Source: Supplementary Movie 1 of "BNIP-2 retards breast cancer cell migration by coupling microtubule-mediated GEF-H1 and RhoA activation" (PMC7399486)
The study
The authors ask whether BNIP-2, a protein with a BCH domain, acts as a scaffold in signalling by the small GTPase RhoA and its activator GEF-H1, and how changing BNIP-2 levels affects the shape, adhesion and migration of MDA-MB-231 human breast cancer cells.

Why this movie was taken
It follows cells just after they are seeded on a collagen-coated surface, to look at early spreading. Two panels, one outlined cell in each: left, control cell line carrying the empty vector (label shVector); right, cell line with stable BNIP-2 knockdown by short hairpin RNA (label shBNIP-2). Phase-contrast, inverted widefield microscope, 10x; there is no fluorescent marker. The blue line is the segmented cell boundary, added during analysis to measure cell shape (aspect ratio); it is not a stain. One frame every 2 min, from 0 to 54 min, with the clock printed in each panel. Scale bar 20 µm.

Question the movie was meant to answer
How do the outline and shape of each cell change during the first hour or so after seeding, and do the control and knockdown cells differ?

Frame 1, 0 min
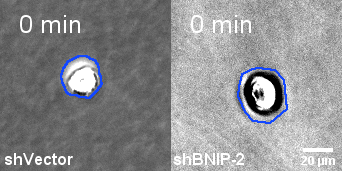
These two MDA-MB-231 breast cancer cells have only just landed on collagen and still keep the rounded form of suspended cells, in which a contractile actomyosin cortex pulls the surface toward a sphere. In both, the thick cell body refracts light strongly and the outline is compact, with an aspect ratio close to one and no long extensions. The control cell has a paler crescent along one side of its body, perhaps a first thin protrusion or a bleb, though a phase halo could look similar. The knockdown cell's outline is somewhat larger, but its dark ring suggests a different focus, so I would not compare sizes yet.

In adherent cells generally, collagen-binding integrins engage the matrix, Rac-driven actin polymerisation pushes out lamellipodia, and adhesions anchor them. RhoA opposes and shapes this spreading: through ROCK and myosin II it tenses the cortex, matures adhesions and restrains protrusion. GEF-H1, held inactive on microtubules, activates RhoA when released. The experiment asks whether BNIP-2 brings these two proteins together. If it does, its loss should weaken RhoA contractility and change how the cell flattens or elongates; the direction is not obvious beforehand, and one cell per condition can only illustrate it.

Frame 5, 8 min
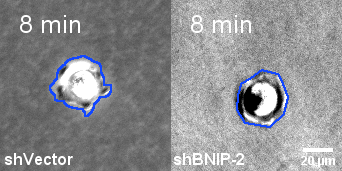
The control cell has begun to spread: after about six minutes with little more than small ripples at its margin, it pushes out several short, pointed protrusions in one two-minute step, so its edge is now irregular around a still thick, rounded body. Phase-dark patches at their bases suggest thin cytoplasm pressed against the collagen. Probably enough integrins have engaged for local actin polymerisation to overcome cortical tension at several sites, with no single front chosen yet. The pale crescent lasted throughout, which argues against one ordinary bleb, since blebs in other cells usually retract within a minute or two.

The knockdown cell rounds up slightly by 4 min, then its dark ring breaks up and its outline becomes angular by 8 min, without clear net enlargement. This could be the cell beginning to flatten or its cortex deforming, but a focus change could contribute. The control thus shows clearer protrusions so far, though differences in landing time could explain that.

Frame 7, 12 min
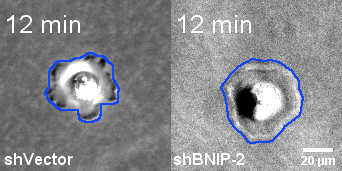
The knockdown cell has entered fast spreading, pushing a thin sheet of cytoplasm out around a body that is still thick. Its outline roughly doubles in area in four minutes, with the edge advancing about 2 µm per minute, a rate typical of actin-driven lamellipodia in other cells. The sheet grows unevenly at first, lagging beside the dark side of the body and leaving a notch, but by 12 min it surrounds the cell almost evenly, so aspect ratio stays near one. The angular outline at 8 min was therefore probably the start of spreading. Membrane stored in surface folds probably supplies much of the new area.

The control cell spreads more modestly and in lobes: its pointed protrusions broaden and persist, one becoming a blunt tongue, while dark patches, possibly ruffles, move outward with the edge. Stronger RhoA-driven cortical tension could restrain it and leave protrusion patchy, but the cells' size, landing time or adhesion could also explain the difference.

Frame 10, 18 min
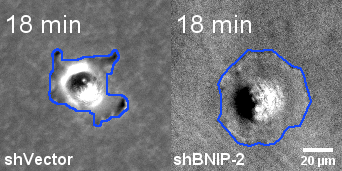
The control cell is remodelling its margin, trading many small lobes for a few arms with little net gain in area. Between 14 and 16 min its flank withdraws to the thick body between two protrusions that hold. The upper corners then sharpen into narrow points, while the lower tongue and its neighbouring lobe become joined by a thin web by 18 min. Inward-curving edges between held tips suggest cortical tension pulling in poorly attached membrane between adhesions, which fits active RhoA–ROCK–myosin II, though neither adhesions nor myosin are visible. The pale crescent stays beside the body as the edge moves beyond it, so it is more likely a phase halo than a protrusion.

The knockdown cell keeps spreading on most sides, with only a shallow notch, reaching about 60 µm across, but its edge has slowed to under 1 µm per minute. Its pale rim dims by 18 min just as the whole panel darkens, so the rim alone cannot show that the sheet is thinning. Weaker contractility could permit this spreading, but its slowing could reflect rising membrane tension.

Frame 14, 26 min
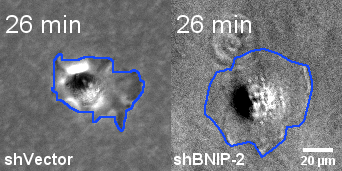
The control cell turns its withdrawn flank into its most active front. A small dark patch, probably a ruffle, appears there by 20 min. The edge bulges from 22 min, and by 26 min it is a broad, thin fan, having advanced about 3.5 µm per minute, as Rac–Arp2/3-driven lamellipodia do in other cells. The neighbouring tongue narrows to a spike while the opposite horn shrinks, so protrusion is becoming one-sided, an early asymmetry rather than proven polarity. Cortical tension there was therefore local or temporary. The bright halo breaks up as the body flattens, supporting the earlier halo reading.

The knockdown cell has nearly finished its fast spreading and remains larger, about 70 µm long and only a little narrower. Its sheet still creeps outward about 5 µm on one side behind a bright, possibly ruffling rim, and it extends a lower tip about 8 µm. On the flank beside the dark part of its body, spreading has probably stopped: a thin dark line along the lower part of that flank, probably the sheet's margin, is fixed from about 20–22 min. The outline there jumps about 11 µm outward at 20 min with no matching change in the image, so I do not count it as protrusion. The cell's notches now resemble the control's inward curves, so such curves alone cannot indicate RhoA differences.

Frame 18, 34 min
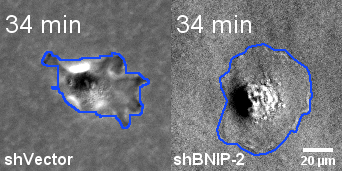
The control cell keeps testing different fronts instead of holding one. By 28 min its fan has lost its flanks and become an arm whose tip advances about 6 µm, then stalls. From 32 min a new sheet with a dark, probably ruffling edge fills the gap between that arm and the lower spike, much as the web formed earlier. The upper shoulder swells behind a curved bright ridge, probably a ruffle, and the far corner extends a knob about 8 µm. Protrusion on both ends means the one-sidedness I noted at 26 min did not last. Repeated collapse and refilling between held tips fits local competition between actin protrusion and contractility.

The knockdown cell barely changes until 30 min, then fills its lower notches and edges outward at the top, so its thin sheet is still being smoothed rather than enlarged. Beside the dark part of the body the outline snaps inward by up to 13 µm between 32 and 34 min, but the image there does not change and the thin dark line along that flank keeps its place. This is therefore probably the tracing returning to the true margin, not a retraction, and it says nothing about contractility. With the margin traced there, the cell is slightly elongated, about 1.2 times longer than wide.

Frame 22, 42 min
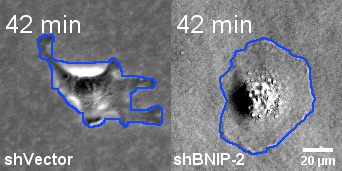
The control cell is becoming branched, growing narrow arms while margins between anchored points pull in. Its new sheet only briefly completes a straight edge by 36 min; activity then concentrates at the lower corner, where a dark, probably ruffling tip advances about 10 µm from 38 to 42 min. The upper arm lengthens as a spike, while the outlined edge between the arms withdraws about 6 µm, although faint contrast beyond it at 42 min suggests some very thin sheet remains. The far knob moves out about 11 µm on a thin stalk, the upper shoulder shrinks, and a new ruffling lobe appears underneath. The flank between knob and shoulder, still for the previous quarter of an hour, now draws in about 3 µm as one smooth concave arc, with a broader bright halo along its steepening side. Actin assembly probably persists at adherent tips while contractility pulls in the margins between them.

The knockdown cell changes little: it advances about 4 µm at the top and smooths its lower side, staying a broad disc only modestly longer than wide. The flank beside the dark part of its body keeps its position. Weaker RhoA contractility could explain this continuous margin, but remains a guess.

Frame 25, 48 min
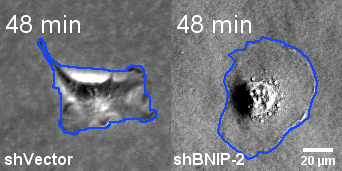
The control cell reverses its branching: it fills the gap between its arms with sheet and reduces its far knob to a thread. The outline spans this gap, about 14 µm wide, in one two-minute step at 44 min, but the image there had brightened only gradually since 40 min, so a very thin sheet probably crept across. By 46 min dark, probably ruffling edges cap the sheet. Its upper corner then advances about 7 µm, while its outer edge draws back by a similar amount by 48 min and the lower lobe steadily widens along the opposite flank. The concave flank between thread and upper corner withdraws another 3 µm or so, so the body is being drawn toward its lower side, probably by contractility. The knob thins stepwise though its tip barely moves, as if adhesion holds the end while contractility or membrane tension empties it. The cell is becoming broad with a narrow tail, but protrusion continues at several corners, so it has no settled front.

The knockdown cell reshapes more gently. It rounds out one side by about 5 µm, where a bright, possibly ruffling rim appears, and extends its lower tip about 4 µm, while its upper left margin draws in slightly. It stays a continuous disc, about 1.3 times longer than wide.

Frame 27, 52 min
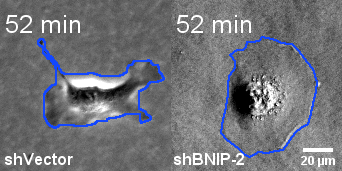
The control cell is stretching between two opposed fronts as the sheet joining its two arms disappears. By 50 min the edge between them has drawn in about 6 µm, while the upper arm advances about 12 µm over the interval and broadens into a fan. A lobe beside the base of the thread advances about 11 µm at the other end. The concave flank keeps withdrawing, now about 1 µm per minute, its fastest so far, the opposite margin draws in up to 5 µm, and the lower spike shortens slightly. Protrusion at two adhesive ends, with contractility or passive tension narrowing the middle, would explain this bipolar shape. The thread keeps its anchored tip but thins further; with a front growing beside its base, it does not mark the cell's rear, as I suggested at 48 min.

The knockdown cell smooths its outline instead, advancing its lower flank about 5 µm in roughly equal steps behind a bright, possibly ruffling rim. A thin sheet still surrounds its granular central body almost completely. It can therefore keep protruding without growing arms, consistent with weaker local contractility but not proof of it.

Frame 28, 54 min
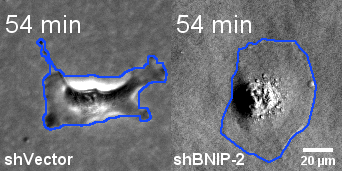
The control cell ends the hour stretched between two competing fronts, its tips still remodelling. Its lobe fills the notch beside the thread's base, advancing roughly 7 µm in two minutes; a dark patch condenses at its lower corner, perhaps a ruffle or thicker cytoplasm. At the opposite end, the fan's shoulder withdraws about 5 µm, leaving knobbed tips that gain up to 4 µm. Actin assembly probably persists at the tips while tension clears cytoplasm behind them. The concave flank between the two ends is still drawing in at about 1 µm per minute, and the thread still holds.

The knockdown cell keeps its broad sheet and the bright rim along its lower flank. Its outline lengthens about 6 µm below and cuts in about 5 µm at the upper left, making it about 1.4 times longer than wide, but the edge is so faint at both places that these single-step shifts may be tracing changes.

Both cells started nearly round; the control ends elongated and branched, the knockdown broad and continuous. That could fit BNIP-2 supporting RhoA contractility, but two cells without a RhoA readout cannot establish it.

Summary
Spreading balances actin-driven protrusion and integrin adhesion against the cortical tension that keeps suspended cells round; none of these is labelled here. Both cells begin compact and nearly round at 0 min. The control cell pushes out short protrusions by 8 min and broad lobes by 12 min. It then repeatedly extends, withdraws and refills its margin: a fan grows by 26 min, sheets fill gaps between arms around 34 and 44–46 min, and a knob thins to a thread by 48 min. From about 34 min one flank draws in steadily between anchored ends, about 13 µm by 54 min and faster toward the end. The cell finishes stretched between two protrusive ends. The knockdown cell sends a sheet almost all the way round its body between 8 and 12 min, then slows, reaching about 70 µm in length by 26 min. Thereafter it remains a broad sheet that grows a little and lengthens modestly; an apparent retraction of one flank by 34 min is probably a tracing change. Probably, protrusion and tension compete locally in the control, whereas the knockdown cell's sheet is restrained less.

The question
The movie answers partly. It shows clearly how these two cells change, but not whether the populations differ. At 0 min both are near aspect ratio one, and at 12 min both are still roughly as long as wide, though the control is lobed and the knockdown smoother. The control's ratio is about 1.6 at 34 min, 2.1 at 42 min and only 1.5 at 48 min, when sheet fills in between its arms, then rises to about 1.9 with the thread or 2.2 without it at 54 min. The knockdown ends larger and smoother, about 1.4. This could fit BNIP-2 supporting RhoA contractility, but a broad disc is not the only expected result: in PC3 cells RhoA depletion gave elongated cells and GEF-H1 depletion smaller spread areas [PMC3376739], and fibroblasts spread either evenly or unevenly, with even spreading surviving Rho-kinase inhibition [PMC2581916]. There is one cell per condition, landing times are unknown, the knockdown's edge is faint, and RhoA and GEF-H1 are not measured.

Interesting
First, the control cell's outlined area grows by about a fifth from 34 to 44 min, then varies by only about a tenth to 54 min while its shape is rebuilt and its concave flank withdraws. Its late protrusions may draw membrane and cytoplasm from withdrawing edges, limited by membrane tension. Moderate confidence, as the outline includes some halo; test it with a membrane-tension probe and a myosin reporter while tracing area in many cells.

Second, the control's thread keeps its tip nearly fixed from 44 to 54 min as its stalk thins. A durable adhesion probably holds a tether resembling a retraction fibre. Fairly sure it is anchored, unsure how; image paxillin and integrin, then cut the thread by laser and watch for recoil.

Third, the knockdown's sheet lags early on the dark side of its body, and its margin on the lower part of that flank seems fixed from about 20–22 min while the opposite side still advances. Local adhesion or residual contractility could differ on that side. Low confidence, because shading could hide a thin sheet and the outline there jumps twice; test with a membrane dye, interference reflection microscopy and a RhoA biosensor.

